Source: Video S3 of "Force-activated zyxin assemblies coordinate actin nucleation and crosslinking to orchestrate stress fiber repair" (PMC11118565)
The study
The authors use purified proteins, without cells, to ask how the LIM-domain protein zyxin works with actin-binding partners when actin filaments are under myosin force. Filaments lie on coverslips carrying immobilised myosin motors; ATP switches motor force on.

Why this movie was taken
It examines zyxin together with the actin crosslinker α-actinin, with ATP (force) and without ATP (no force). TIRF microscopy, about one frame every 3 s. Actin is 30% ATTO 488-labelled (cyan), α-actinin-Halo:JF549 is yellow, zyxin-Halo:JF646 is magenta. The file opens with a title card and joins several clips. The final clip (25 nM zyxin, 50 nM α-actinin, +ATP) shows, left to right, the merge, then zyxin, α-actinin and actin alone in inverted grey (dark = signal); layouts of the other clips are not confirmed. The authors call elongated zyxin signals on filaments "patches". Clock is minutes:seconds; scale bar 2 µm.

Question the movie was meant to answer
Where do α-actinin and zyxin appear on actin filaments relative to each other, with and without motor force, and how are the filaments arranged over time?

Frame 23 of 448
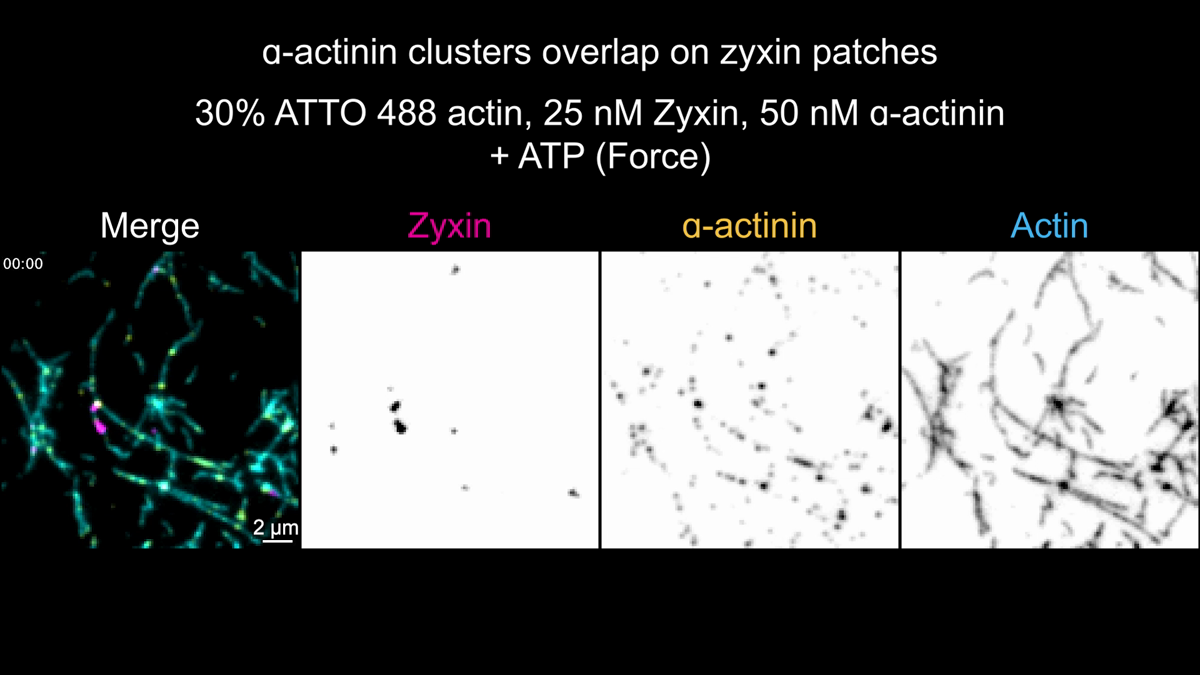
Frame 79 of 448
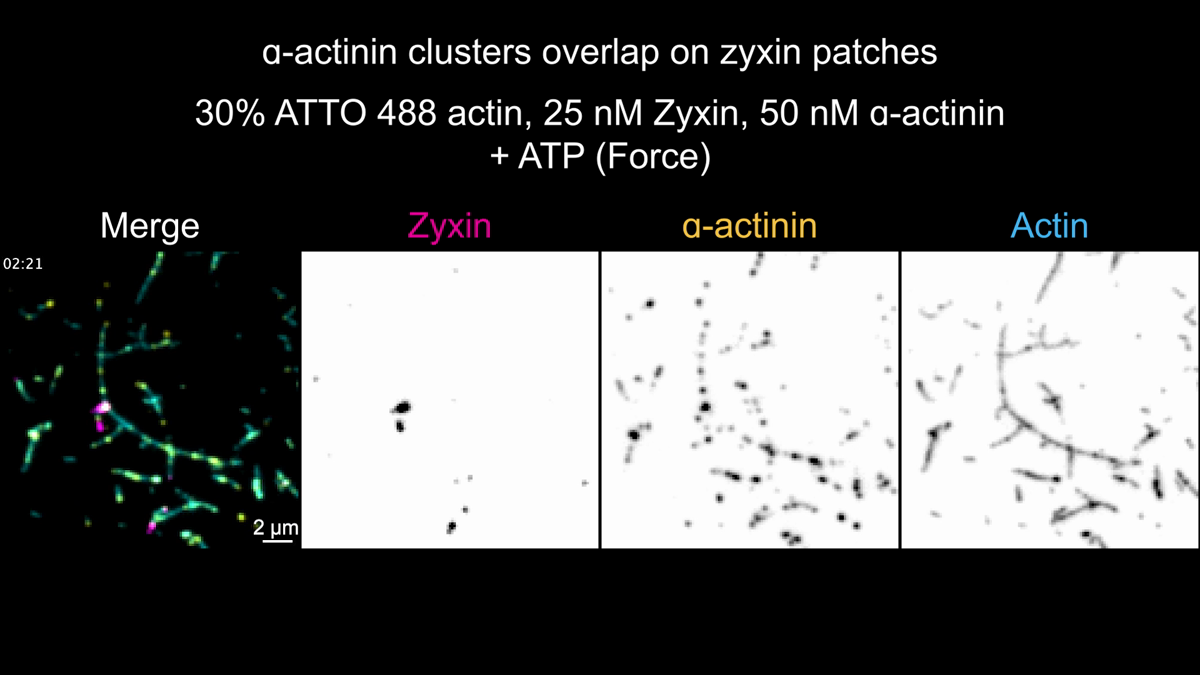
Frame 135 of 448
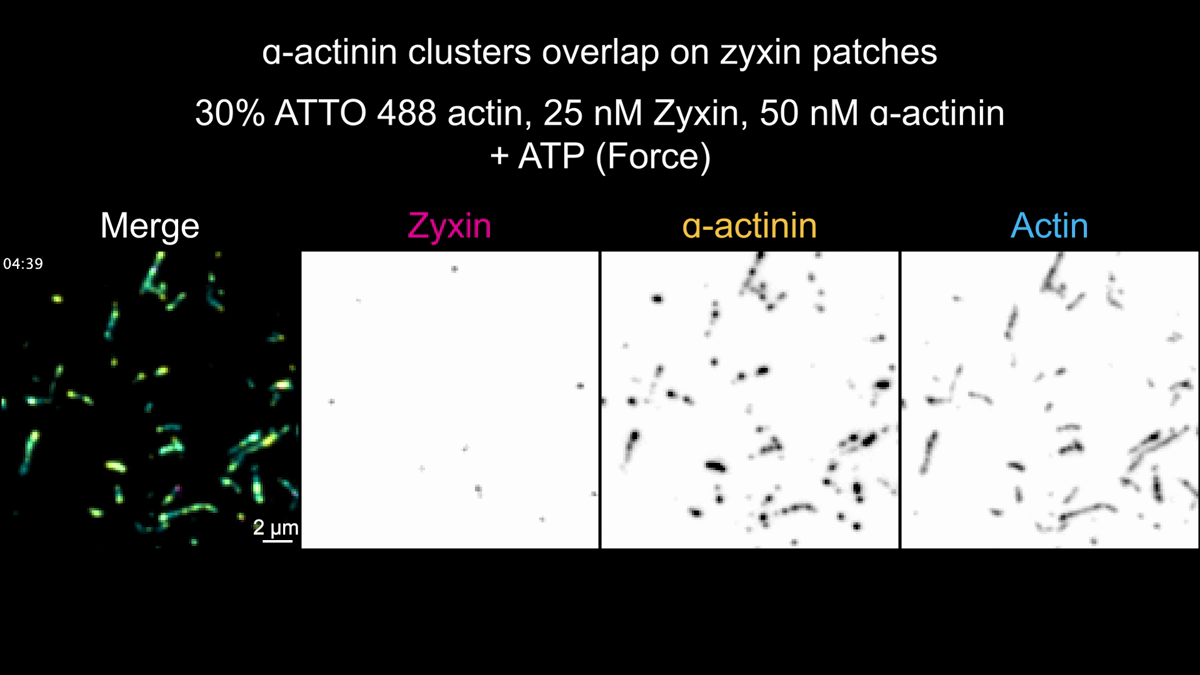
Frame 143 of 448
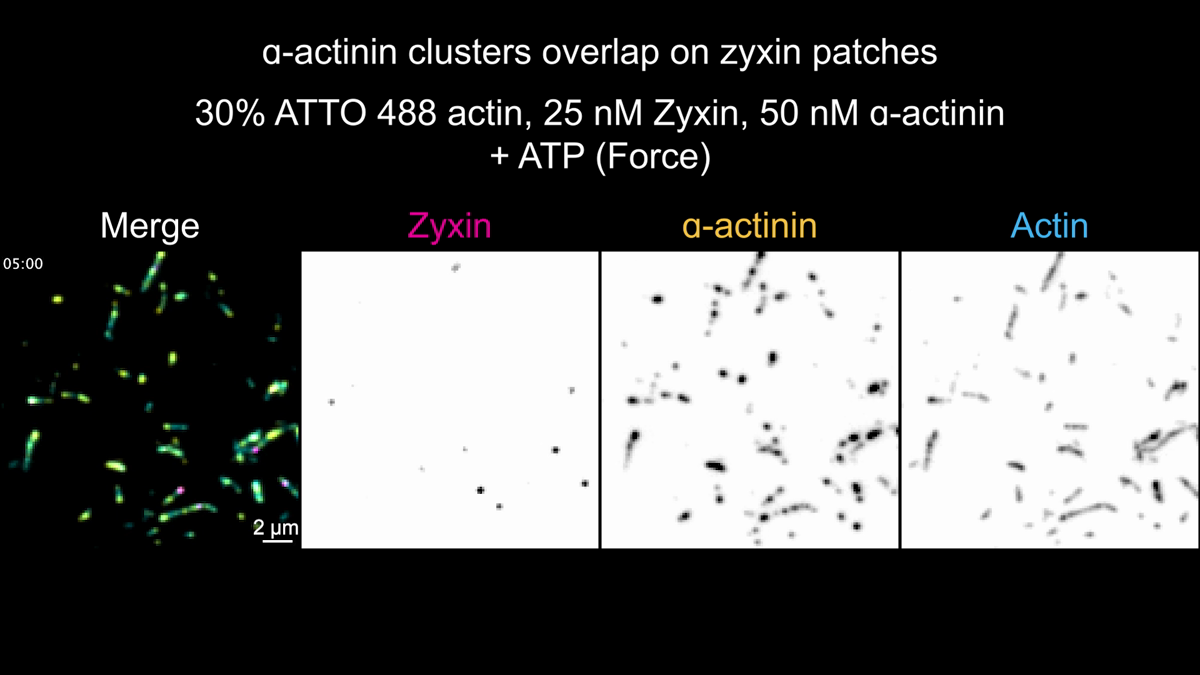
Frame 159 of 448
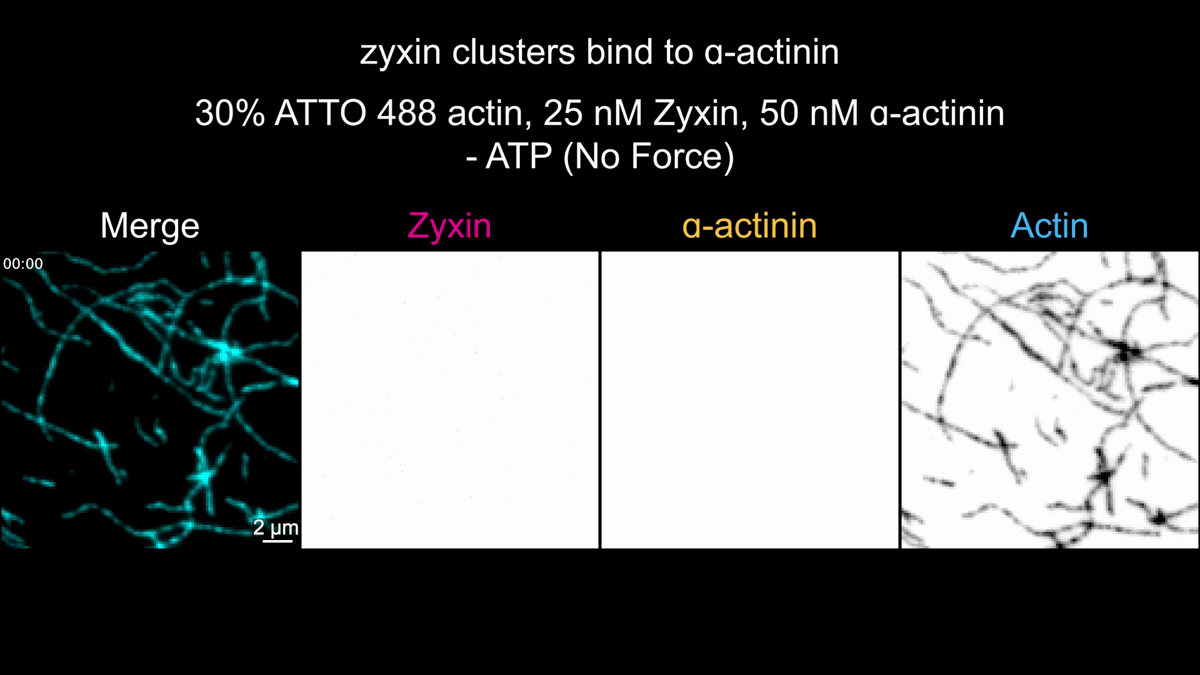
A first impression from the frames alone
Zyxin rebuilds as a tail past the visible end of a freshly broken filament, with no α-actinin. My notes record the filament parting at 02:33, the upper patch vanishing in that 3 s step, and zyxin then extending to about 1.4 µm from the other severed end (02:39–02:51) before being lost at 02:57. At 02:48 an elongated zyxin patch stands where there is little visible actin. A free end should carry no tension, so this does not fit simple tension sensing on one visible filament. Inference: a thin residual strand still spans the break, or zyxin self-assembles from the end, or it sticks to glass. The authors report zyxin bridging fragments without α-actinin; the new part here is regrowth within seconds of the break and on one end only.

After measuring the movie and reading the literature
Zyxin tail regrows on one broken filament end
In one event, an actin filament snapped, its zyxin patch vanished within one 3-second frame, and a new zyxin tail with no visible actin grew from one broken end and was lost about 20 seconds later, which looks like one more of the zyxin 'tails' the authors already describe.

What could not be shown comes first. This is one event. No other movie opened gave a second: of 10 other automatic hits, none is a filament that breaks and regrows zyxin. Force on the tail, sticking to glass and a hidden strand cannot be tested here.

The event is real. A long curved filament carries zyxin at its bend. Between 02:30 and 02:33 it parts and the upper patch vanishes, while a second patch about a micrometre away stays bright. At 02:36 a small zyxin spot appears at the upper broken end. It is about 1.1 µm long by 02:39, 1.5 µm by 02:51, and gone by 02:57. Its outer half lies on no detectable actin, and α-actinin is absent throughout. The opposite end grows nothing comparable.

The tail does not point across the gap. Its foot lies near the left lobe of the lost patch, 1.2-1.5 µm from the opposing end, so a strand spanning the break is unlikely. The reader's premise that the free end carries no tension is not established. The filament's α-actinin marker was nearly still before the break, moved while the tail grew, paused for two frames near full tail size, and sped up on loss. A second marker on the same filament paused with it. But speed during growth, 0.036 µm/s, equals the later tail-free speed, 0.038, and isolated slow steps occur without a tail. The load is therefore suggested, not shown.

The closest match is the source paper. It calls such structures tails: zyxin on one fragment, past visible actin, which stalls the filament at full size and releases it on loss, perhaps by sticking to glass (Fig. 1B, Fig. S1D-G, Fig. 2E). The roughly 20 s life fits their 13.8 s half-life, and absence of α-actinin fits their finding that it needs actin to join a patch. The foot site was empty in 0 of 42 frames positive after loss, so no lasting residue on glass was seen.

What remains is narrow. The paper derives tails from bridges. Here one patch disappeared for a frame before the tail formed, and the first 0.55 µm was added while the visible actin end stood still. An unlabelled remnant or a bridge shorter than 3 s could explain this.

Verdict: a genuine single example of a published structure with a slightly unusual start. Faster imaging with fully labelled actin and many breaks would be needed to make it a finding.

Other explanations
(1) Hidden thin actin strand from the upper end to the foot, about 15%. For: display clipping, 30% labelling, fast first extension as if along something already there. Against: display floor under the distal half while the dimmest 5% of visible ridges read 33. A strand across the break is less likely still, since the tail does not aim at the opposing end.
(2) Zyxin self-assembly from an unloaded end, about 8%. For: speed during growth is no lower than later without a tail. Against: the pause and speed-up at loss. No-ATP comparison is weak: 0 of 298 patch-frames were actin-free without ATP against 35 of 248 with ATP, but those 35 come from only two places, this tail site and the static lower patch, and the no-ATP field has denser actin.
(3) Zyxin on glass independent of the filament, about 7%. Against: growth starts at the filament end, the top follows it, and the site is empty after loss (0 of 42).
(4) Detection dropout of a patch that never left, about 5%. For: one-frame dropouts do occur in S2 and the no-ATP clip. Against: the neighbouring patch stays bright, and the new structure starts elsewhere with another shape.
(5) Splice or repeated frame, under 1%.

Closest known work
PMC11118565 (opened; the source and nearest): same structure, growth, stall and rupture. Left as new: in 1 event the patch vanished fully for one frame before a tail formed, with no bridge seen in between at 3 s sampling. PMC3749209 (passages read): zyxin and paxillin gather within seconds at stress fibre strain sites in cells; different system, no single-filament tail in those passages. PMC3711034 (abstract only): damaged stress fibres. Searches 19, 20, 22, 23, 26-28 gave no other report; the source's ref. 25 on LIM patches was not found by the search and not read.

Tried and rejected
Regrowth as a rule: abrupt losses followed by a new patch within about 12 s and 1 µm, against random times: S3 +ATP 1/4 (chance 15/746; this event), S3 no ATP 3/5 (87/744), S1 1/45 (8/1073, every second frame), S2 6/19 (78/691). I viewed all 10 other hits: flicker of persistent spots or patches near short fragments. Rapid return is thus commoner without force than with it in this test, because it counts dropouts; it does not support force-driven regrowth. Load test: suggestive only, see numbers. My first version leaned too hard on the sideways pull and the no-ATP contrast; both are narrowed. Filament-end finder with threshold 40 failed and was replaced. Intensities are clipped display values and were not integrated.

